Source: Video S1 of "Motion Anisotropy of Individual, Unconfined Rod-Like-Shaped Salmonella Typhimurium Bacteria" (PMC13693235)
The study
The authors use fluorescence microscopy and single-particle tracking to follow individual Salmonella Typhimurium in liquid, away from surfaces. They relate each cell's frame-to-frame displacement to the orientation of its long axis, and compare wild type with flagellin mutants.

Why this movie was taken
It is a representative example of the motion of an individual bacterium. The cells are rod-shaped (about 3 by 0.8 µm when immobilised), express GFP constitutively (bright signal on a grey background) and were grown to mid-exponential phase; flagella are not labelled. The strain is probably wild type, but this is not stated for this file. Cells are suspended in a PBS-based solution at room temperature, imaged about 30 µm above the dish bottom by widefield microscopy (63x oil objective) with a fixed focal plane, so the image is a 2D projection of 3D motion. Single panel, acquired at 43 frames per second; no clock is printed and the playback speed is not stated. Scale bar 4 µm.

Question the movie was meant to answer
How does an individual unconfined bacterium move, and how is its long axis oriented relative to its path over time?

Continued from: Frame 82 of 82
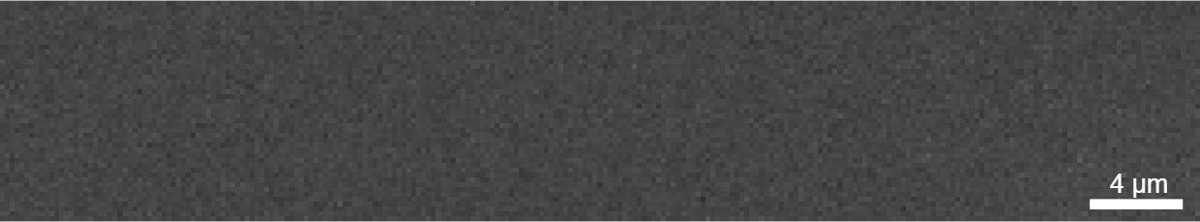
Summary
*Salmonella* swims by turning helical flagella with proton-driven motors. In a run, the bundled filaments push the cell while its body counter-rotates, and an off-axis push makes the body wobble (PMC6126814). Viscosity stops the cell almost at once when thrust ends. Assuming each movie frame is one acquired frame, the movie lasts about 1.9 s. One bacterium arrives as a haze (0 s, frame 1) and crosses about 50 µm at roughly 30 µm/s, far faster than diffusion. Its GFP image flickers in focus early on (about 0.4–0.5 s, frames 20–23). Meanwhile a second, very blurred cell slides across its path at roughly 20–25 µm/s (frames 12–28), so one common flow is unlikely. The first cell zigzags at about 0.75 s (frames 31–34), and its compact image then leans to varying sides of a nearly straight course (about 0.8–1.6 s, frames 35–68). It then blurs on the other side of focus, and its projected progress nearly stops for two frames (about 1.6 s, frames 69–71). It resumes near its old heading and leaves the view by 1.9 s. Probably this is one run, sloping gently through the focal plane, with a wobbling body. No clear tumble is seen, and flagella are not visible.

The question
The movie answers partly. The path is clear: this cell keeps a persistent, nearly straight mean course with small sideways swings (frames 12–68, especially 31–50). Its projected axis varies from along the path (frames 54 and 58) to 35–50° off it (frames 50 and 56) and nearly across it (frames 52, 60–62 and 68). Over frames 29–68 it shows no detectable preference for the path: in the 25 most elongated images the mean cosine of twice the angle is 0.05 ± 0.14, where 1 is aligned and −1 crosswise. These angles come from ovals of about 1.1 by 0.8 µm, only a few camera pixels across and often saturated. In frames 1–23 the axis cannot be read, and near the end the cell is too defocused. One cell of unstated strain, seen in 2D, cannot establish a general rule.

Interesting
1. The in-focus body image never exceeds about 1.25 µm (frames 29–68). A 3 µm rod precessing around an in-plane course should sometimes lie flat and show its full length, and cells in two companion movies reach about 1.7 µm. Near best focus almost all the light also stays within 0.9 µm of the centre, which a 3 µm rod standing on end should not allow. An unusually short cell is therefore likelier than persistent tilt. Confidence is moderate, because GFP brightness does not mark it as small. Measure membrane-stained cells in 3D, with shorter, unsaturated exposures.

2. The body leans and sways faster than its course changes: its axis shifts by a median of about 40° per frame, probably several times what rotational Brownian motion would give. This could be precession caused by an off-axis bundle. Confidence is moderate for wobble, low for its rhythm: *E. coli* bodies rotate at about 23 ± 8 Hz (PMC12173490), around the limit of what 43 frames per second can follow. Label the filaments, image at several hundred frames per second, and compare with non-flagellated cells and passive beads.

3. The late pause ends near the original heading. It could be a brief bundle loosening without a full tumble, or motion in depth. Confidence is low. Track cells in 3D with labelled filaments, and test smooth-swimming *cheY* mutants, which should lose pauses caused by motor reversal.

